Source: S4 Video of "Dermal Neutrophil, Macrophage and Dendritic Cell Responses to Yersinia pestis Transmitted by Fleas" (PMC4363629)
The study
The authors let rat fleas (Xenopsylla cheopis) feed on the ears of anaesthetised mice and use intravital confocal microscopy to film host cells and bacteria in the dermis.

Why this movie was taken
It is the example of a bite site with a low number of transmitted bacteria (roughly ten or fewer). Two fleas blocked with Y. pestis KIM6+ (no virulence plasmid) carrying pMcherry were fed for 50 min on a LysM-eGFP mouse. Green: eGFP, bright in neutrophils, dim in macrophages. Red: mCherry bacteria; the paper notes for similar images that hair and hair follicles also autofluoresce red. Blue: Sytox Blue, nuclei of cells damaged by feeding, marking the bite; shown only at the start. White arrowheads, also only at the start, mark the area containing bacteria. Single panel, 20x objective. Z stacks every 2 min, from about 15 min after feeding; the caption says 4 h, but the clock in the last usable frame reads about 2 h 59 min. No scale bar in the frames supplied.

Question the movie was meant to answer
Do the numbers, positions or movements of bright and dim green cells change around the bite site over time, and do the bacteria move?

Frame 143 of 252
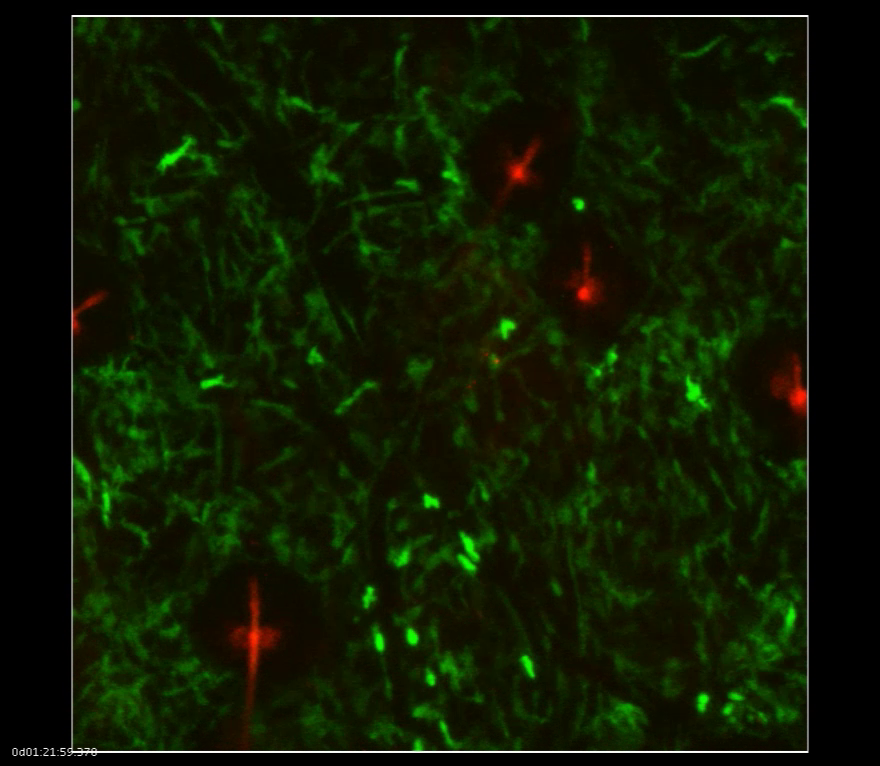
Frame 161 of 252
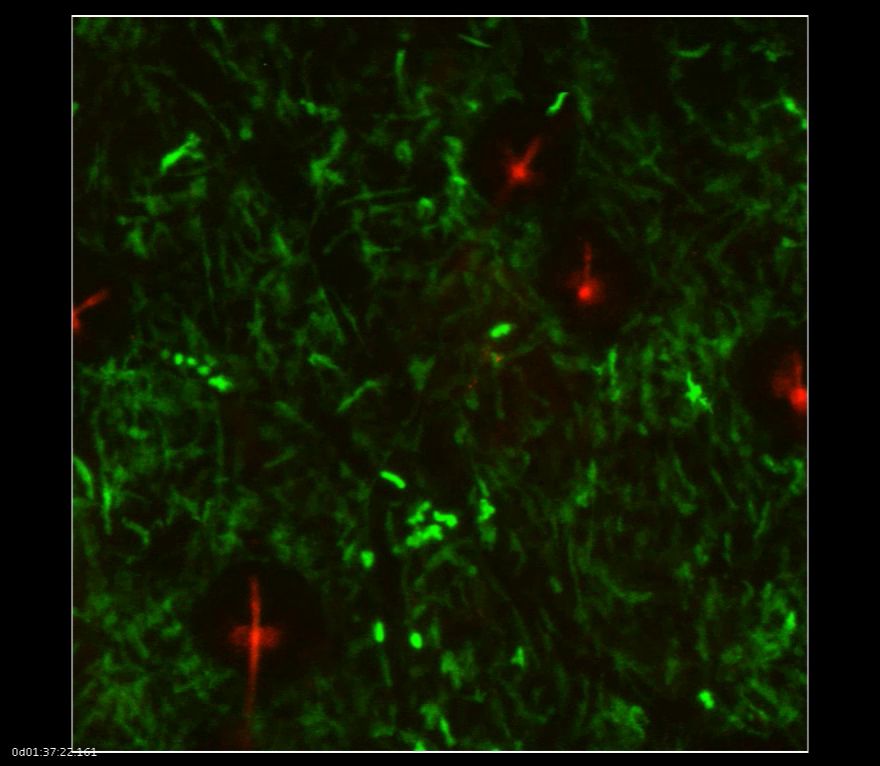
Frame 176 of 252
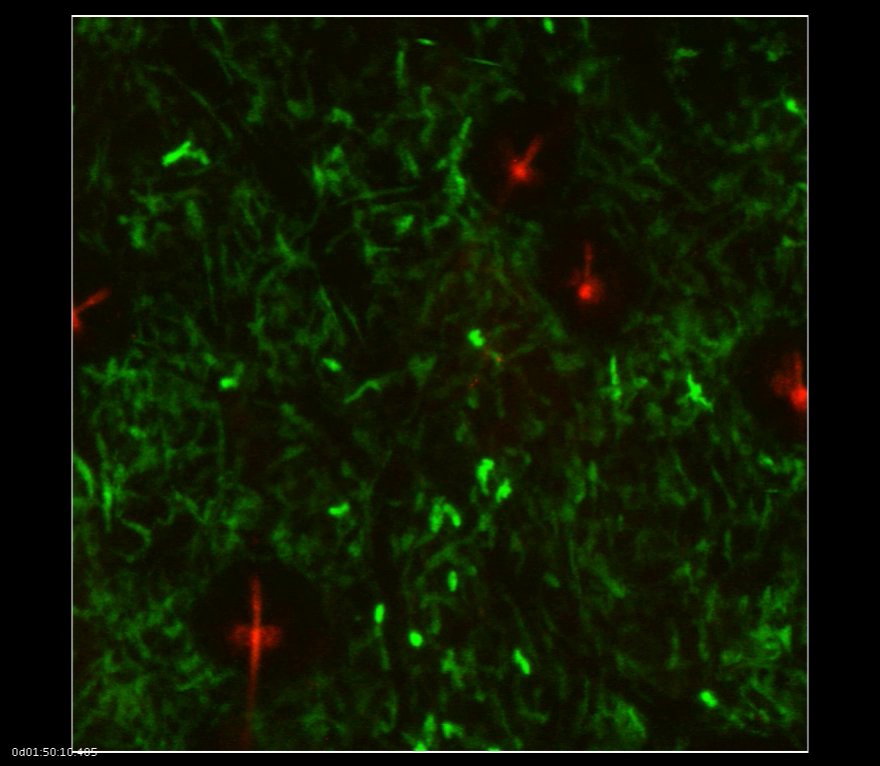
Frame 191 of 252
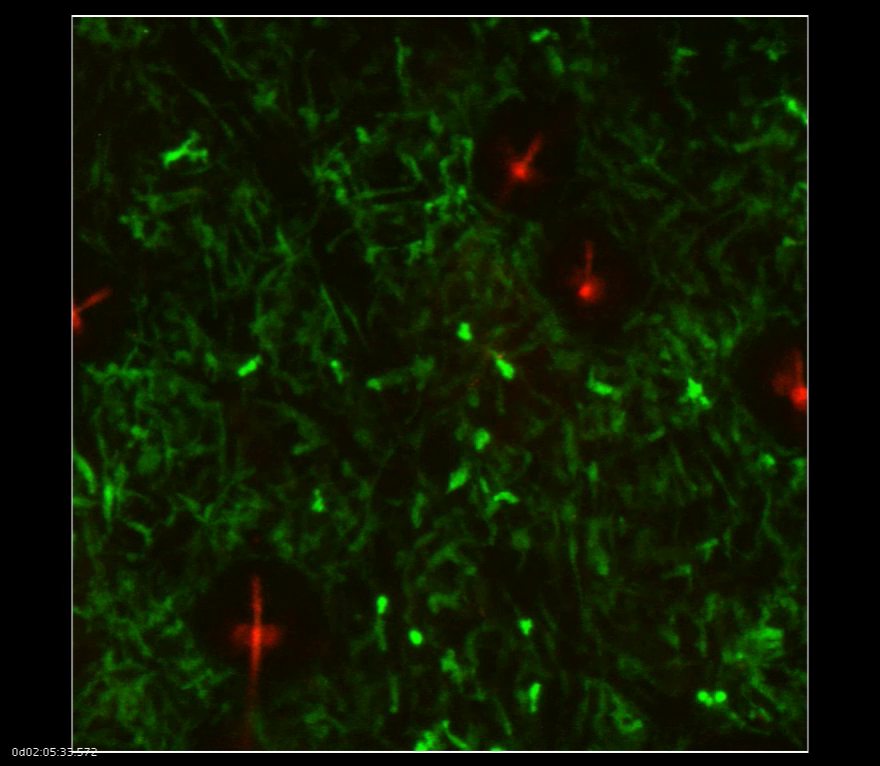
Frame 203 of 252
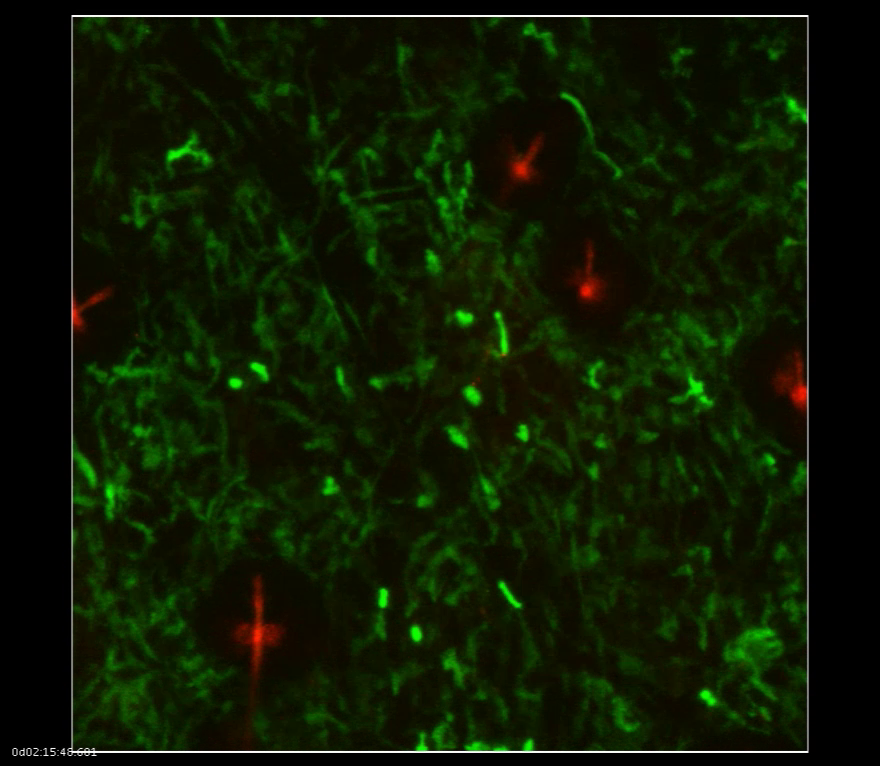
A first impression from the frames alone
Distant sessile LysM-eGFP cells change from spindle to branched at about the time the dim cells begin to shift inward. Seen: both cells stay in place. The upper-left one is a simple spindle through about 77-82 min and a clear Y by about 102 min. The right-hand one becomes star-like or Y-shaped over a similar period. The notes date the first inward slip of dim cells near the bite to roughly 75-100 min. Inference: sessile myeloid cells may pass through a field-wide activation step more than an hour after the bite, expressed as process extension far away and migration nearby. Light exposure, anaesthesia or small depth changes could do the same.

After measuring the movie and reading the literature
Two stationary skin cells slowly grow arms
Two of fourteen bright objects that stayed near one place around a flea bite grew longer arms, but about 45 minutes apart, and one stationary cell in an unbitten control ear also lengthened and shortened an arm, so the film does not show a shared alarm spreading across the skin.

The decisive test, an unbitten LysM-eGFP ear scored cell by cell in z stacks, is not among these movies. What can be said is narrower.

Two bright cells that stay roughly in place were reported to turn from spindle to branched as dim macrophages near the bite began to move. Their shape changes are real; a shared switch is not shown. Among 14 persistent bright objects, 2 lose at least 0.2 in solidity, precisely the two reported, with largest steps at 89 and 134 min.

The upper-left cell is already forked in the first time-lapse frame. Its side arm fades at 45-85 min, a thicker one grows at 82-102 min and a third appears from about 133 min. The right-hand cell does begin as a spindle. It puts out short spikes, partly recovers, and makes two long arms at about 133-161 min. Drift is smooth, thresholded area is stable and the arms grow stack by stack, so focus change is unlikely, though projections cannot rule it out.

Part of the background holds up. With bright cells masked, change in the dim mesh rises from about 60-80 min, most strongly near the bite, in line with the migration the paper reports. A rod-shaped object left of the bite holds its form to about 89 min and is then lost or displaced. These points favour some activation in this ear, but do not tie it to the two distant cells.

The controls cut both ways. In S2, one edge-cropped cell starts branched and withdraws its branches. In S10, with no fleas, one stationary forked cell lengthens, shortens and re-lengthens an arm, and the outer field also grows more changeable. Against my reading, 0 of 6 S10 objects show the net branching of the two main-movie cells, and that S10 cell never passes from spindle to branched. S10 uses CD11c-YFP and the measure misses its faint arms, so neither result settles the matter.

The source paper shows this experiment in overview and as neutrophil scores, without cell shape. It treats bright cells as neutrophils. The nearest paper I opened reports dermal dendritic cells that arrest and become dendritic after LPS or Leishmania. All that is left as new is two already stationary LysM-bright cells in one bitten ear.

I infer, at about 60%, that the two cells cycle their processes independently. Cause and cell type are untested.

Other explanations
1. Field-wide or bite-driven activation, shown as arms far away (about 15%). For: mesh change from about 60-80 min, graded by distance; both cells end more branched; 0 of 6 in S10. Against: 2 of 14 only, 45 min apart; branches were present before in one of the two.
2. Light, anaesthesia, mounting or warming (about 15%, may add to the best explanation). For: in unbitten S10 the change at 220-320 px rises from about 0.07 to 0.2 between 0-60 and 80-120 min. Against: one movie, other reporter, and its 0-120 px bin stays low.
3. Focus change, or overlap of neighbouring cells in projection (about 10%). For: only projections are supplied; intensity falls about 25%; the lower bead of the right cell may be a second cell. Against: arms grow over successive stacks, area is stable, drift is smooth.
4. Display saturation hiding early branches: explains why the upper-left cell looked like a spindle in small stills, not the later growth.

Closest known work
- PMC2583051 (opened in passages), the nearest: in CD11c-YFP ear skin, dermal dendritic cells arrest and become dendritic-shaped 2-4 h after LPS or within 20 min near Leishmania, and extend and retract processes. Same: process growth in dermal phagocytes after a danger signal. Differs: reporter, stimulus, and cells that were motile before. Left as new: only that 2 already stationary LysM-eGFP-bright cells did so in one flea-bitten ear.
- PMC7660907 (opened in passages): dermal resident macrophages at sand fly bites; passages read do not report this change.
- PMC4961461 (abstract only): dermal perivascular macrophages extend protrusions in steady state.
- PMC8648768 (listing only): cites the macrophage cloaking paper, which was not opened.

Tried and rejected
- First crops missed the cells; redone in checks.
- Tile analysis of five movies returned nothing; replaced by a local-correlation version. Absolute values are not comparable between movies.
- The 0-100 px curve in a check includes neutrophil movement; the masked version in a check is preferred.
- The earlier statement that other nearby stationary cells keep their shape was by eye from a check and too broad; replaced by the count in a check, which includes a rod that changed.
- The persistent-object detector needs brightness, so it includes mesh patches, misses faint arms in S10, and its late solidity values are unreliable for objects whose area collapses to about 65 px.
- Ly6G, F4/80 and z-depth tests cannot be run.

